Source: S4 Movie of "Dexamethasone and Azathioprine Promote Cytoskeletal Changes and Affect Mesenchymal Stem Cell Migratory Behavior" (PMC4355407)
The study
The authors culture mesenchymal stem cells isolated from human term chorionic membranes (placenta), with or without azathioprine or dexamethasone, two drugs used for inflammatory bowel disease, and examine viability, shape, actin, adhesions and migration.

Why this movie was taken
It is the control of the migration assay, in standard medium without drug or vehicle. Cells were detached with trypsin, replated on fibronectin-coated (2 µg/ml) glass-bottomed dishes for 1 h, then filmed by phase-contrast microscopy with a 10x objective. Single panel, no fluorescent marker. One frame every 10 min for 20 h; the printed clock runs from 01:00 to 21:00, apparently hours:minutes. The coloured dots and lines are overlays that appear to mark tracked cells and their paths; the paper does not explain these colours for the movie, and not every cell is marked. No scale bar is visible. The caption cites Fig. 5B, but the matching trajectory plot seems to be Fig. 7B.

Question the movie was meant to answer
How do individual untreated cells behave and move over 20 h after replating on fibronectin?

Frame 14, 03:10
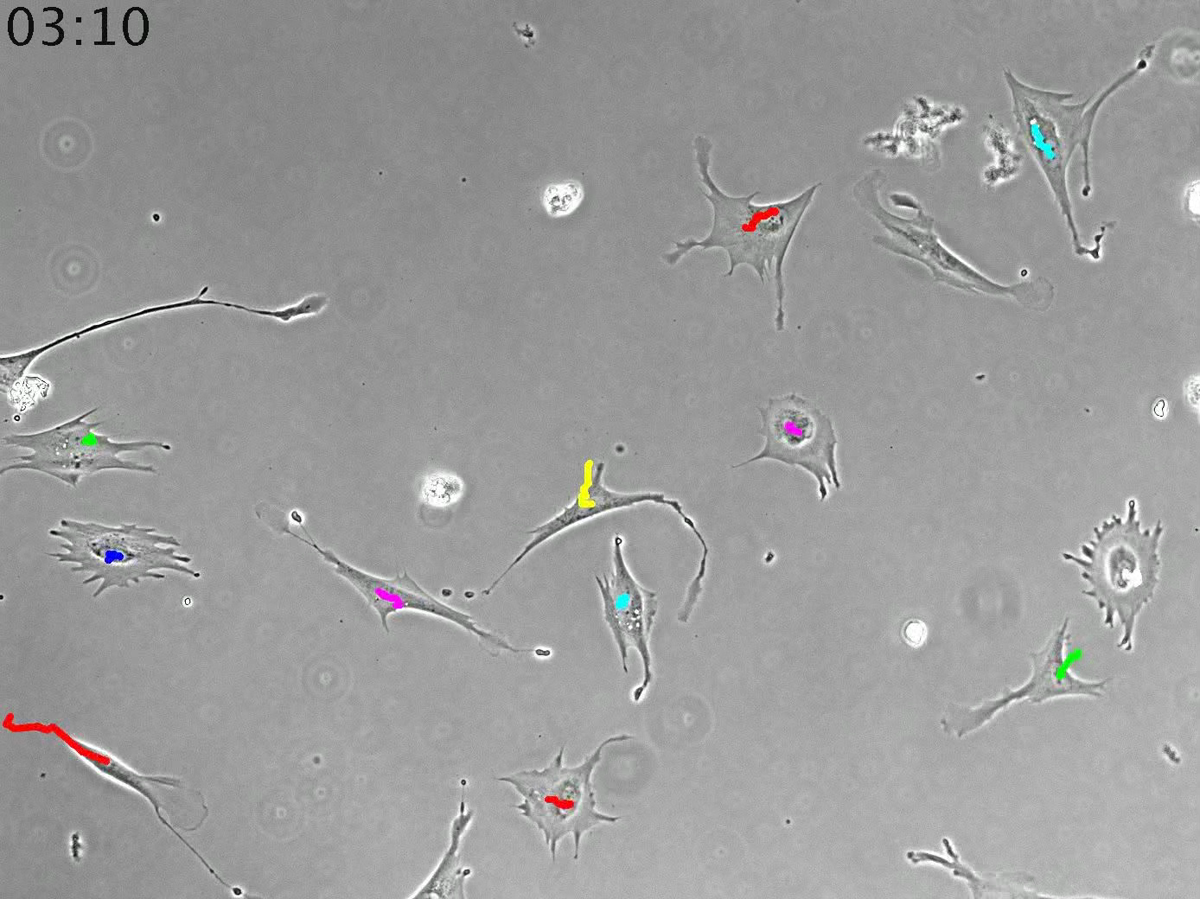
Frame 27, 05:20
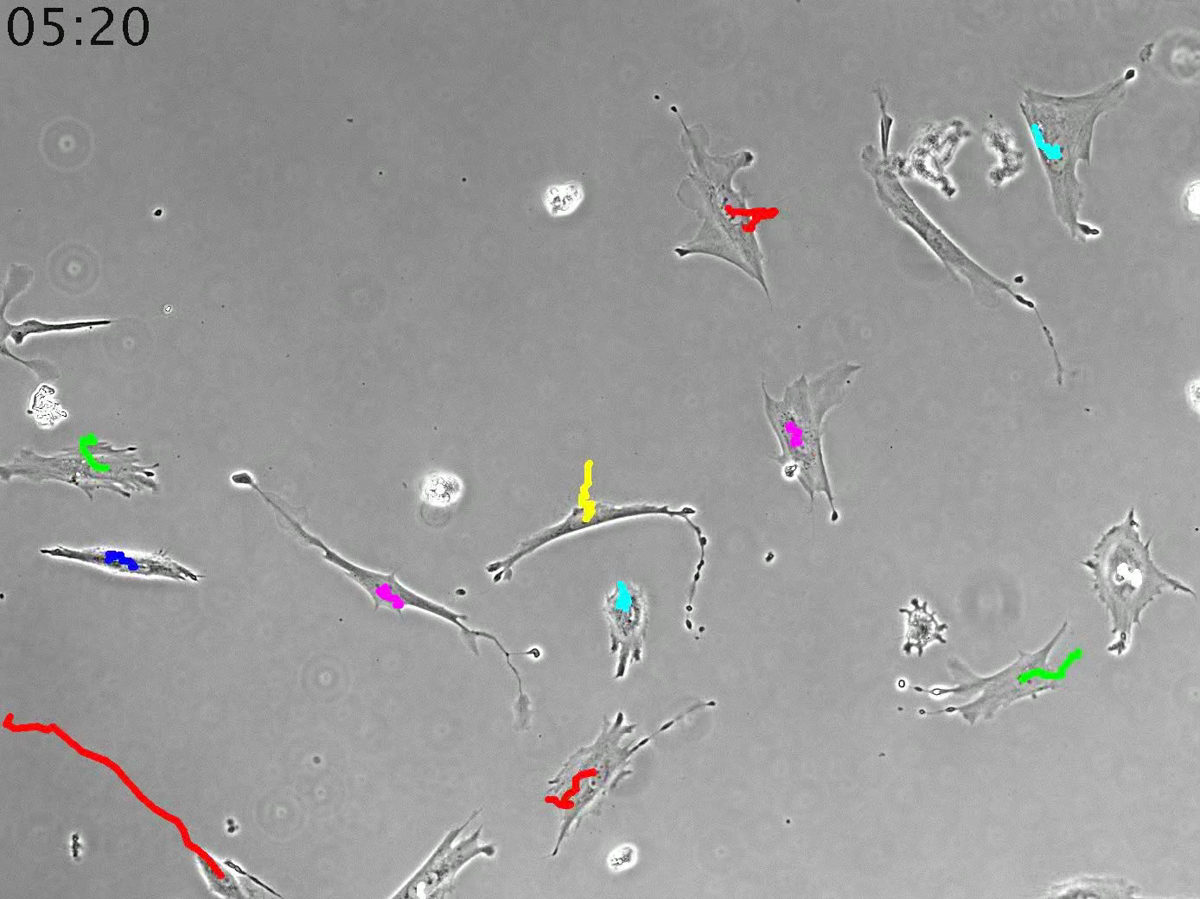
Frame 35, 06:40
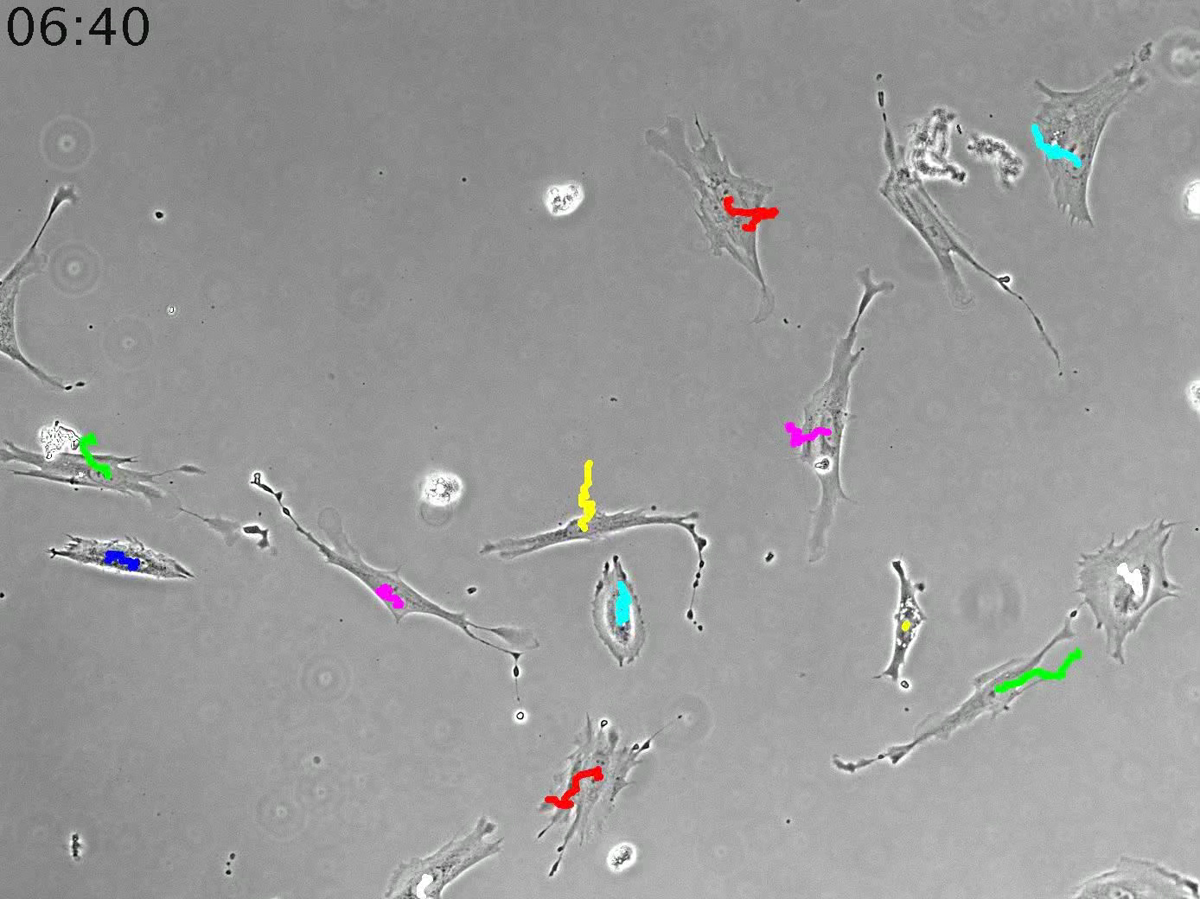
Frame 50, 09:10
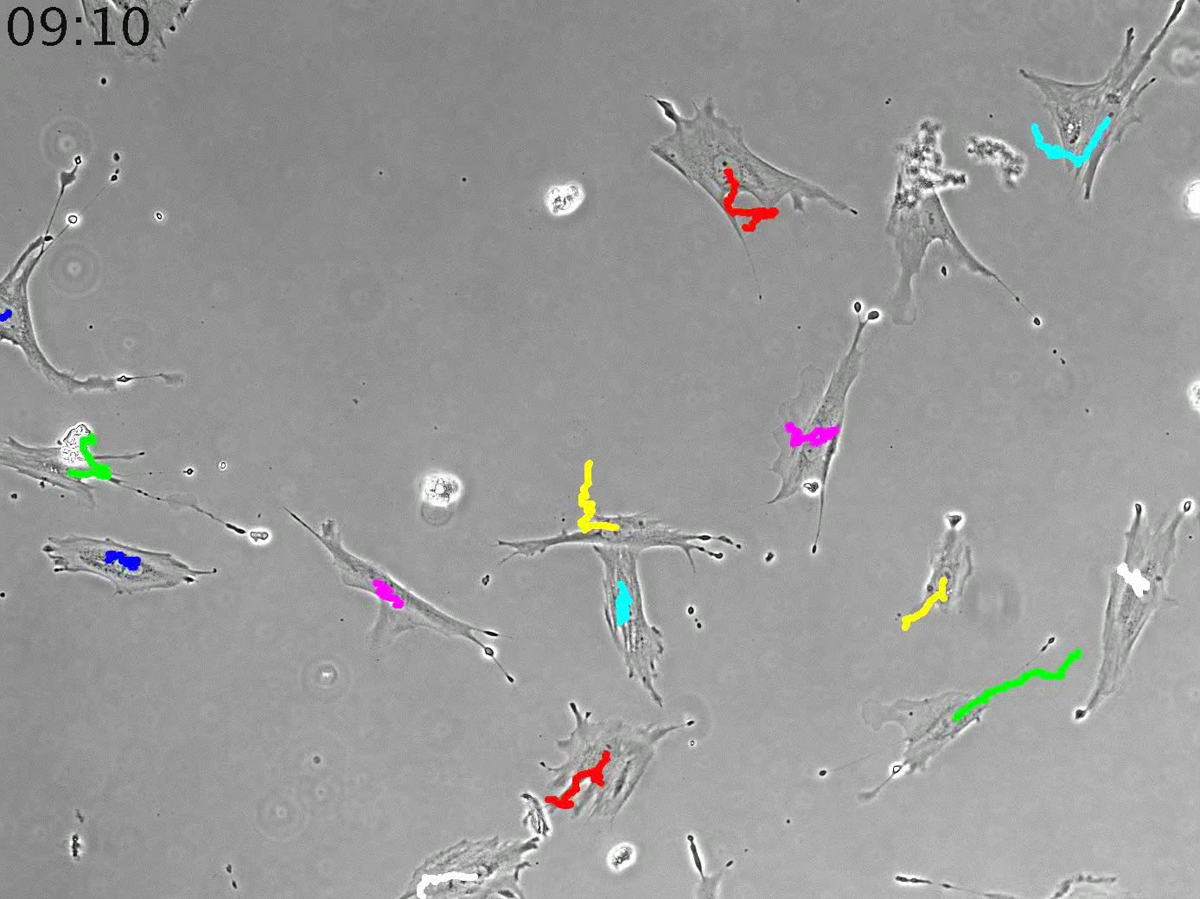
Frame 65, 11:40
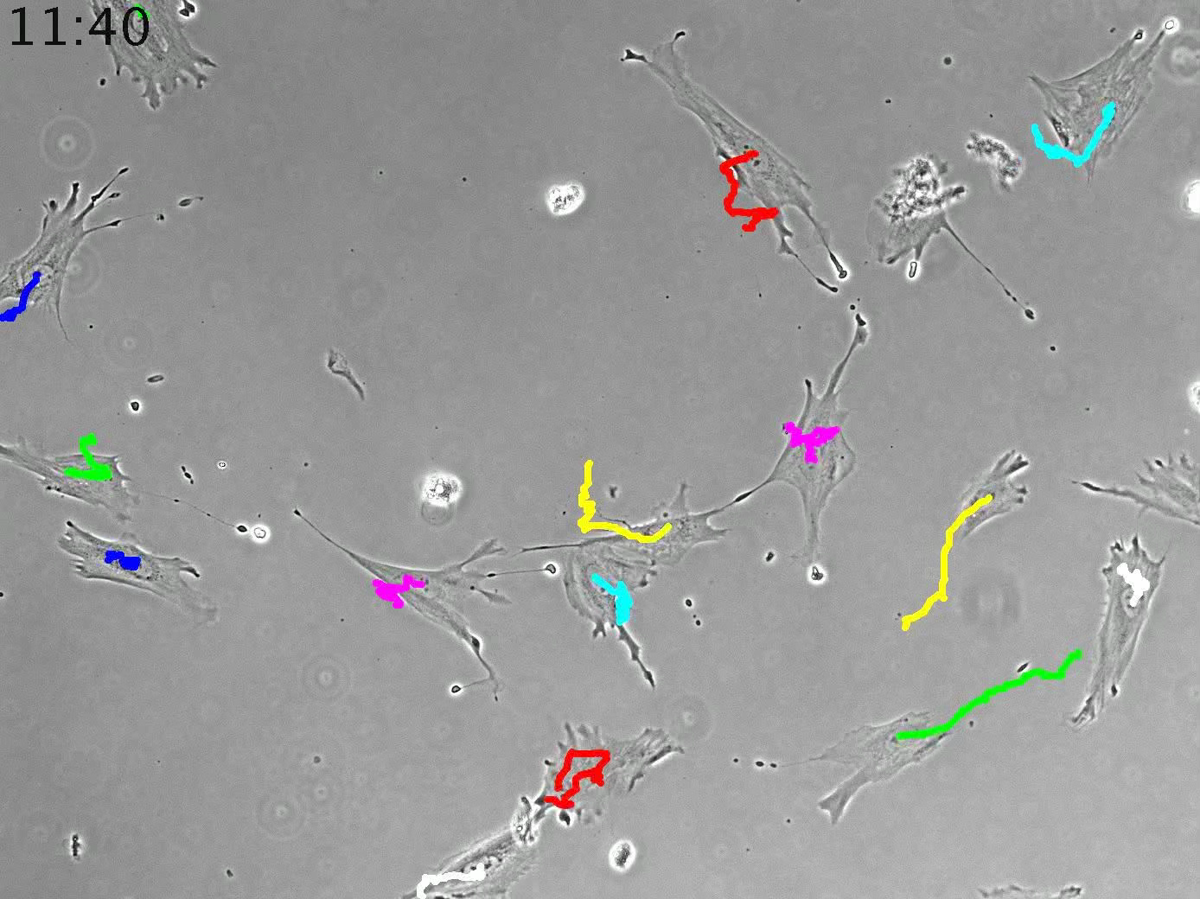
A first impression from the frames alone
One cell gathers a loose debris clump, packs it tightly and carries it. Seen: a loose clump lies beside a flat spindle cell by frame 14. The cell overlaps it by frame 50, the clump is compact over the cell body by frame 80, and it moves with the cell by frame 110. A second clump nearby stays loose. Established: mesenchymal stromal cells can take up dying cells. Inference: this could be surface clustering by retrograde flow or partial engulfment, and phase contrast cannot separate the two.

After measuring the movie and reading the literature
One stem cell packs and carries debris
Over about 17 hours, one untreated placental stem cell touches a loose clump that has settled beside it, moves in under it, and ends up holding it as a tight round mass that travels with the cell, while a similar clump nearby keeps its size and place.

What is untested comes first: phase contrast at 10x cannot tell whether the clump lies on, in a cup of, or inside the cell, what it is made of, or which force moves it. Packing into a ball was seen once.

Mesenchymal stromal cells are known part-time scavengers. In this control movie a loose, branched clump settles beside an untracked spindle cell at frame 14. A protrusion touches it by frames 15-18, then for about four hours the clump keeps its shape while the cell moves in beneath it. Its arms then fold inward, the mass becomes rounded by frame 90, and it jumps with the cell when the rear lets go at frames 102-104.

Between frames 18-30 and 104-121 the outline shrinks 27% and solidity rises from 0.80 to 0.95. A second clump in the same frames changes +1% in area and becomes slightly looser. Displacement is 107 px against 4.5 px. The late outline includes the cell, so how much is packing and how much is the cell rounding around the clump is not separated.

Other events narrow the claim. In S9 (dexamethasone 24 h) a flat cell captured and carried a loose clump, but solidity and circularity did not change and area fell 17%. So 2 of 3 loose clumps touched in the events followed were carried and 1 of 3 was balled. In S5 one compact ball was carried; in the main movie another touching a cell for hours was lost. Three S7 clumps stayed put; none shrank by more than 6%, but one became smoother with 23% larger area, so smoothing alone is weak evidence. S6 and S8 gave no clear case in sampled whole-field views.

The best explanation, at about 65%, is adhesion followed by traction or rearward surface flow, with the clump mainly outside or cupped. An arm projecting until frame 84 and a projecting fragment in S9 favour this; the smooth final ball speaks against a fully outside position.

The paper does not report it in the text searched or in Figs 5 and 7 and S1-S2 Figs. Astrocytes have been filmed gathering and engulfing corpses in the same sequence (PMC3312890), and MSC uptake of dying cells is established (PMC10349065). What remains is a clear single example of packing, and two of carriage, in placental stromal cells. Confocal membrane labelling and myosin inhibition would be the next tests.

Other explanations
1. Partial or progressive engulfment: for, the smooth final ball and known MSC and fibroblast uptake; against, size and the long-projecting arm. Full engulfment by frame 121 about 10%; a deep cup about 30%, overlapping the best explanation.
2. The cell rounds around an adherent clump and the shared outline exaggerates packing: about 20% as the main cause. For: brightness jumps at frames 86-90 and 103-104; in S9 the cell stays flat and no ball forms. Against: arms fold at frames 43-70 while the cell is spread.
3. Spontaneous settling: about 5%. For: 1 of 3 S7 free clumps grew smoother. Against: none of the 3 shrank appreciably, and the neighbour became looser.
4. Contact is enough: against, the second clump was touched at frames 1-4 and left; a compact ball touching the green-tracked cell from about frame 28 to 51 was not packed (1279 -> 1190 px at frame 49) and was displaced by frame 52.
5. Stage drift or a frame splice: excluded by the second clump's fixed place (4.5 px) and continuous change.

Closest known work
Nearest opened: PMC3312890 (passages). Time-lapse of cultured astrocytes adhering to dead cells with processes, dragging them to the cell body and engulfing them. Same gathering sequence; differs in cell type, in the astrocytes not migrating, and in uptake shown by TEM. Left as new: one placental MSC packing a body-sized clump, and two MSCs carrying loose clumps while moving.
PMC10349065 (passages): murine and human marrow MSCs take up dying neutrophils. Same cell class; no large clump packed or carried in the passages read.
PMC7864402 (passages): human fibroblasts engulf necrotic cells at low rates, with a tubulin dome over the corpse. Supports the cup rival; fixed cells.
Abstract only, not opened: PMC5691206 (cell aggregates clear microparticles), PMC6364505 (Dictyostelium carry particles). Gaertner 2017 on platelets: cited title only.

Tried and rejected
Segmentation without opening merged processes with the clump. The S5 ball was lost by the texture mask and redone by brightness. In a check the row for the second main clump jumped onto the gathered mass (its apparent +59% is an identity switch) and is discarded in favour of; both S5 free-clump rows were lost. A check returned nothing. My first report called the S7 areas unreliable; the repeat with outlines drawn supports them, so they are now reported, including the one that goes against me. The granular mass at lower left of the main movie was not counted.

